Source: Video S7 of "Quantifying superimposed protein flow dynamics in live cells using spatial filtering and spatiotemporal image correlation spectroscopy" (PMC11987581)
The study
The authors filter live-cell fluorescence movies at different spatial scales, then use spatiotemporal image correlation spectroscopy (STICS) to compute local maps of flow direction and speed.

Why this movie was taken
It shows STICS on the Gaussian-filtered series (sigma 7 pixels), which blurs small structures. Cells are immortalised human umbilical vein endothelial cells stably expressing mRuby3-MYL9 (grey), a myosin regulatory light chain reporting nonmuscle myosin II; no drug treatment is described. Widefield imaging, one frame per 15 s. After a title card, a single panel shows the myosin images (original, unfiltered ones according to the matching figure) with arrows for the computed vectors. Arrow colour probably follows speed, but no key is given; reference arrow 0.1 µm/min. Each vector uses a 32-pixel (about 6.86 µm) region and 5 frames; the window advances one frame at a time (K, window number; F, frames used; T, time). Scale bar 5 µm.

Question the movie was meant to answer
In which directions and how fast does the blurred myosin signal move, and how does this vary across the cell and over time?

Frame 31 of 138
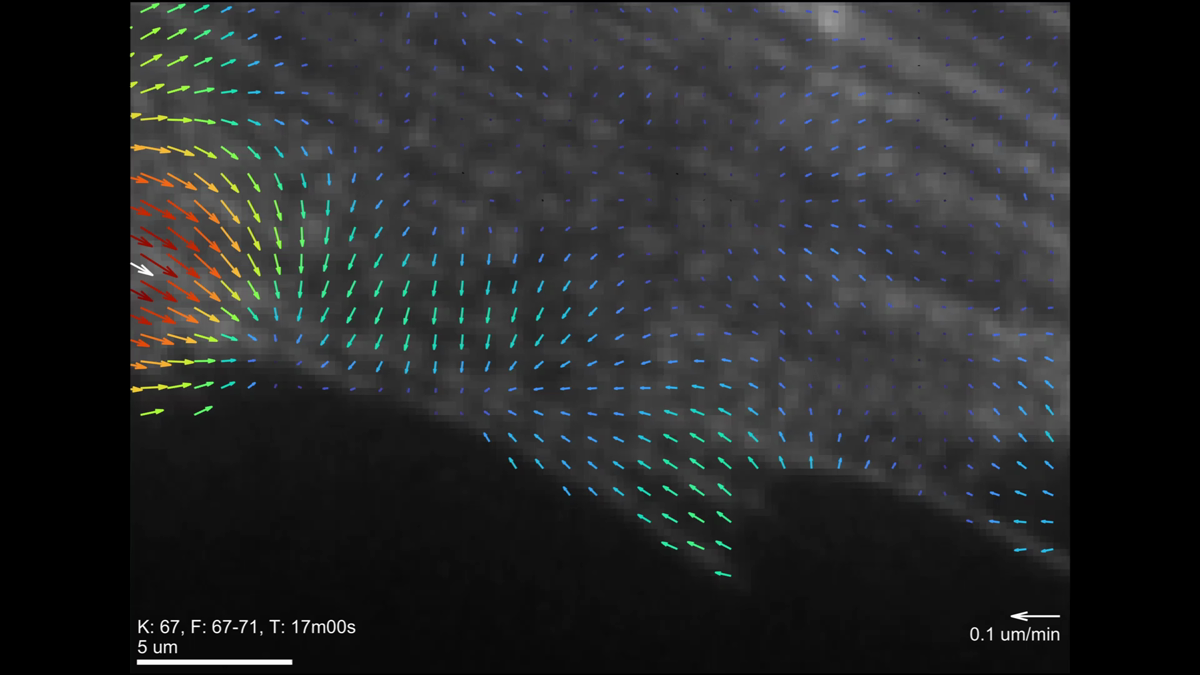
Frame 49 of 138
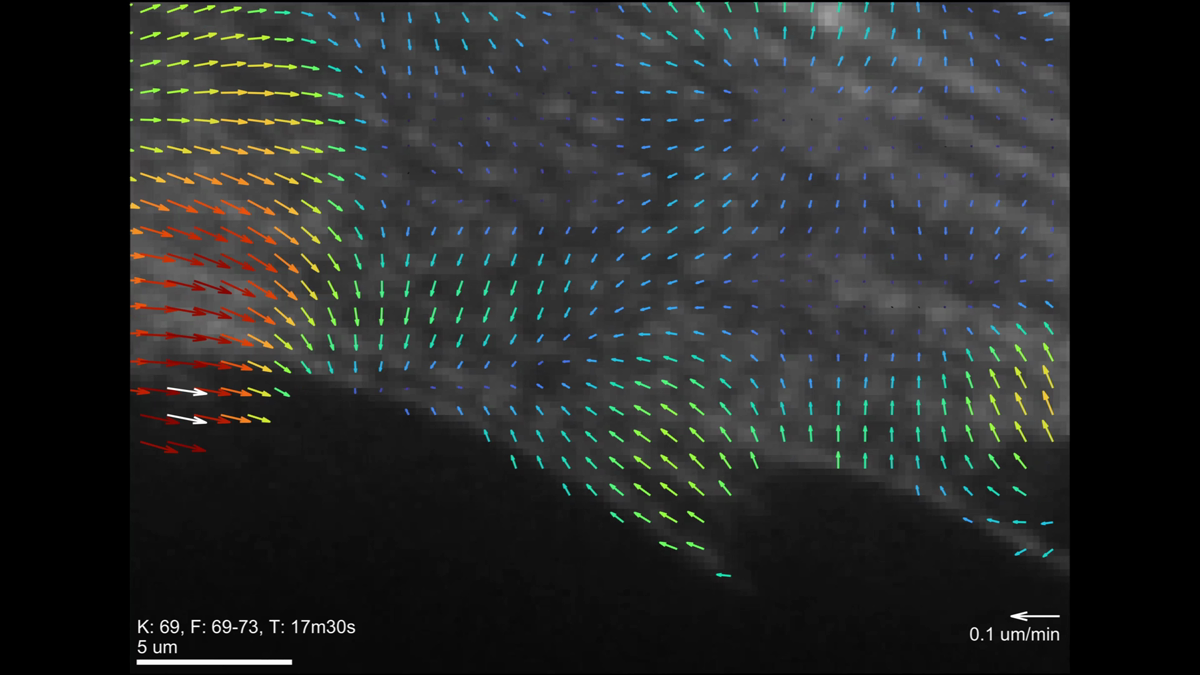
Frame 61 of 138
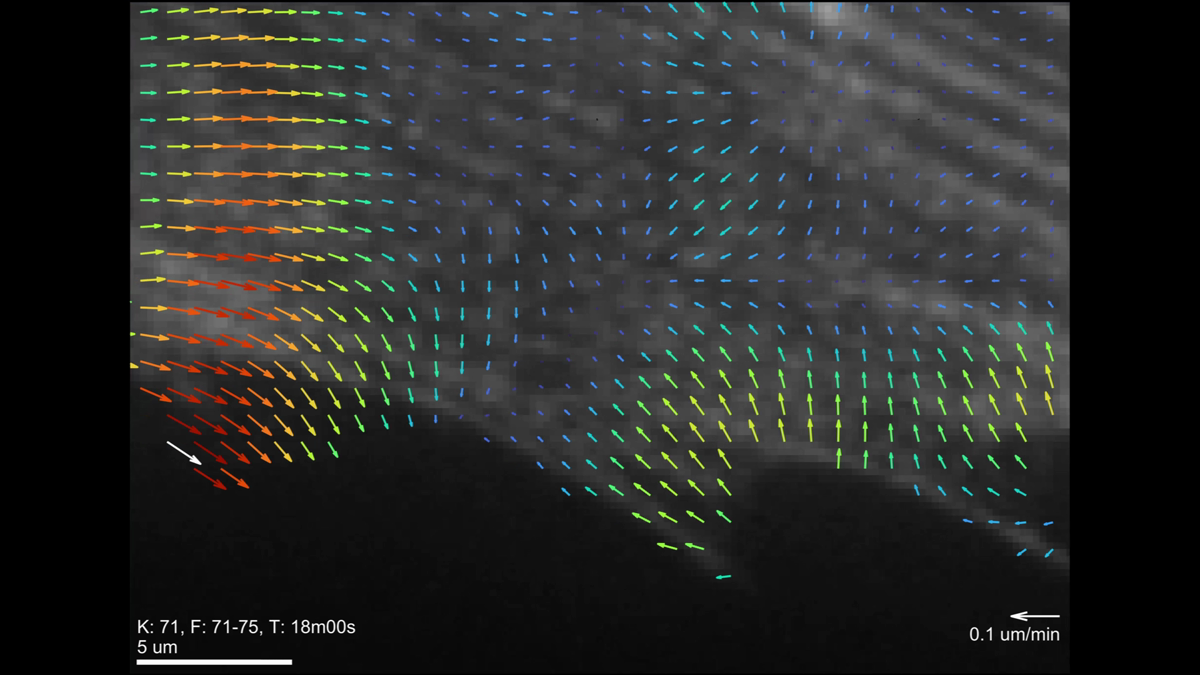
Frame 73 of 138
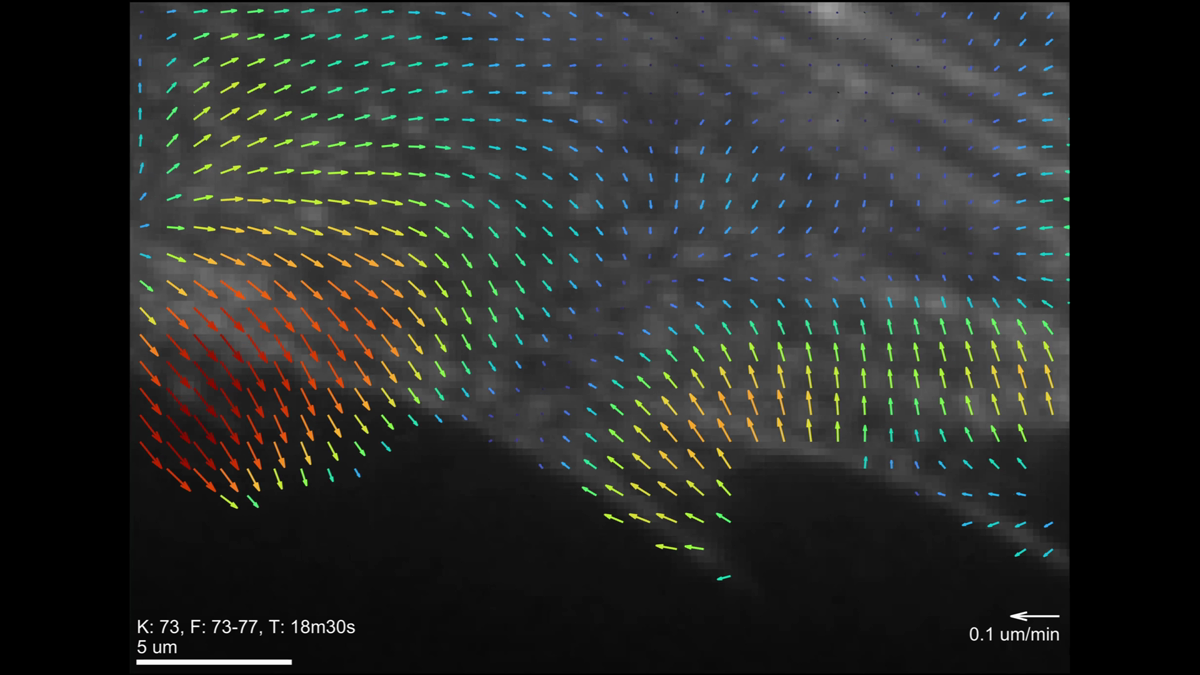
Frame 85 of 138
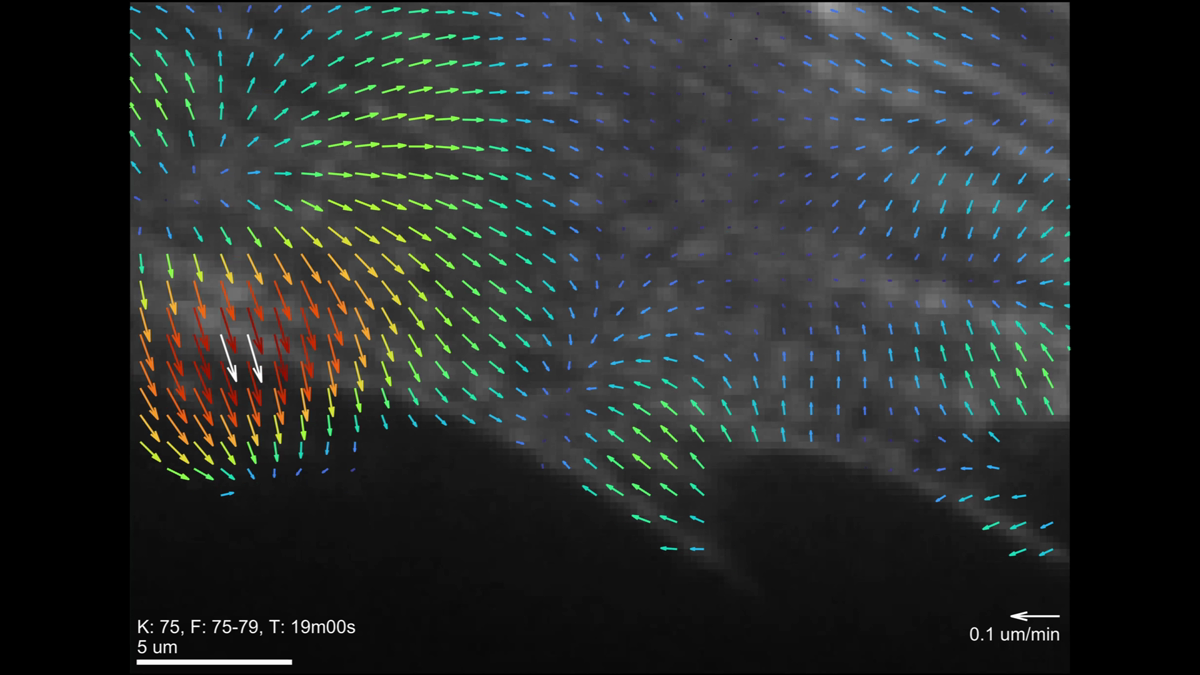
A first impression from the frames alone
Bundles slide sideways as a connected sheet, then stop with the concave edge at about 19 min. Frames: thick bundles and the mottled myosin between them move inward together, perpendicular to the bundle axis, by about 0.35-0.4 µm from 17 to 19 min. The concave arc retreats by a similar amount, and both stop within about 30 s. The outer margin parallel to the bundles moves only 0.1-0.15 µm, so stage drift explains a minor part at most. Known: in cultured endothelial cells, actin fibres drift inward at about 0.1 µm/min. Inference: a brief, cell-scale contraction passes through one connected network, and adhesions or membrane tension then balance it. The abrupt, shared stop is the unusual part, because steady retrograde flow would not end everywhere at once.

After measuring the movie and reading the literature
Myosin bundles creep sideways, then mostly slow down
In one blood-vessel cell, myosin bundles crept sideways, away from the cell's free edge, by about a third of a micrometre in two minutes and then most of the cell slowed, but about half of that motion is shared with the cell's anchored tips and some parts kept moving.

No test of cause was possible: these data hold no substrate beads, adhesion marker, activity sensor or inhibitor, and only one cell at this scale. What follows is movement only.

The first reader saw thick myosin bundles, the mottled myosin between them and a concave edge arc move inward together from 17 to 19 min, then stop. Movie s005 holds the same recording without arrows and spans 12.5-22 min on the main clock, so the claim could be checked on a longer record.

The motion is there. Bundles, knot and arc gained 0.31-0.36 µm across the bundle axis in those two minutes, and the tracker recovered 0.33-0.345 of an imposed 0.35 µm. The main movie with arrows masked agrees. The outer margin moved only 0.03-0.07 µm.

But the retraction-fibre tips, the nearest thing to fixed points, moved 0.15-0.16 µm the same way, and tip 1 also levels off at about 19 min. Tip and body steps correlate at 0.90, backward steps included. The images were registered beforehand, so stage motion or leftover registration error is likely, though tips pulled by the cell could contribute. About half the displacement is not secure cell deformation.

After subtracting the tips, 28 of 33 overlapping tiles still move inward in 17-18.75 min. Of these, 21 lose more than half their speed in 19-21 min, 8 stop and 10 keep moving above 0.05 µm/min. The median slowdown, 0.083 µm/min at 18.5 min, is the largest in the record. That favours a real, widespread slowdown. It does not favour one sheet with one stop: upper-right bundles and the mottled interior go on, the arc resumes, and the left side was already fast before 17 min. Only 6 of 28 tiles were slow before and stopped after.

Sideways inward movement of endothelial fibres at about 0.1 µm/min is published (PMC4320108). What is left is a shared slowdown in most of one field of one cell. The source paper does not mention it in the parts read; its Figure 4 kymographs run along bundles, and Figure 2 is static.

Contraction of a connected network, or relaxation after a small retraction fibre was lost at about 16.5-18.5 min, are possible causes by timing only. Substrate beads in the same field, and more cells, would settle both how much is cell motion and whether such slowdowns recur.

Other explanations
1. Brief contraction of one connected network, then balance (about 20%). For: 28 of 33 tiles move inward together and 21 of 28 then slow. Against: 10 of 28 continue above 0.05 µm/min; left tiles were already fast before 17 min (up to 0.26 µm/min); the parallel margin moves the other way relative to the tips (-0.042 µm/min); left myosin intensity peaks near 17 min and falls while mid-right intensity keeps rising. Mechanism untested.

2. Collapse of a small retraction fibre lets the edge relax (about 10%). For: a second line beside the arc and tip 1 fades or merges at about 16.5-18.5 min in kymographs, and the spike between the tips in early s005 frames is later gone. Against: motion far from the arc is as large; timing only, untested.

3. Stage drift or registration error alone (about 5%). For: r=0.90 and 0.15 µm at the tips. Against: a rigid shift cannot give 0.32 µm in bundles and 0.07 in the margin. Rotation and scaling were not fitted.

4. Arrows, or bleaching (below 1%). Against: arrow-free and arrow-masked tracking agree; thick-bundle intensity only changes from 145 to 153 grey levels. Focus was not measured separately.

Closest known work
Nearest: PMC4320108 (opened at passages). GFP-actin in cultured endothelial cells, kymographs drawn across fibres, sideways movement toward the cell centre at about 0.1 µm/min at baseline, doubled after thrombin. Same: fibre movement, direction, speed. Different: mean velocities only in the passages read; what is left as new here is a minute-scale slowdown shared by most, not all, of the field in one cell.

PMC4714978 (opened at passages): U2OS arcs fuse during centripetal flow, linked to other fibres, with rising tension; it is elongation at adhesions that halts, not sideways motion across a field.

Abstracts only: PMC7877910 (stress fibres embedded in the cortex); PMC7710677 and PMC13646499 (local contraction pulses in adherent cells); PMC8391736 (concave arcs at adherent cell edges).

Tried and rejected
The overlaid movie was used only as a cross-check because arrows cover much of it. A fixed mark in the background was sought; only smooth haze was visible, so tips had to serve, and their choice was varied. A repeating burst was considered and dropped: tested slowdowns before 17 min are at most 0.020 µm/min. Along-axis motion was not interpreted, since line-like bundles leave it poorly defined. One tracking and one kymograph script failed and were rerun.

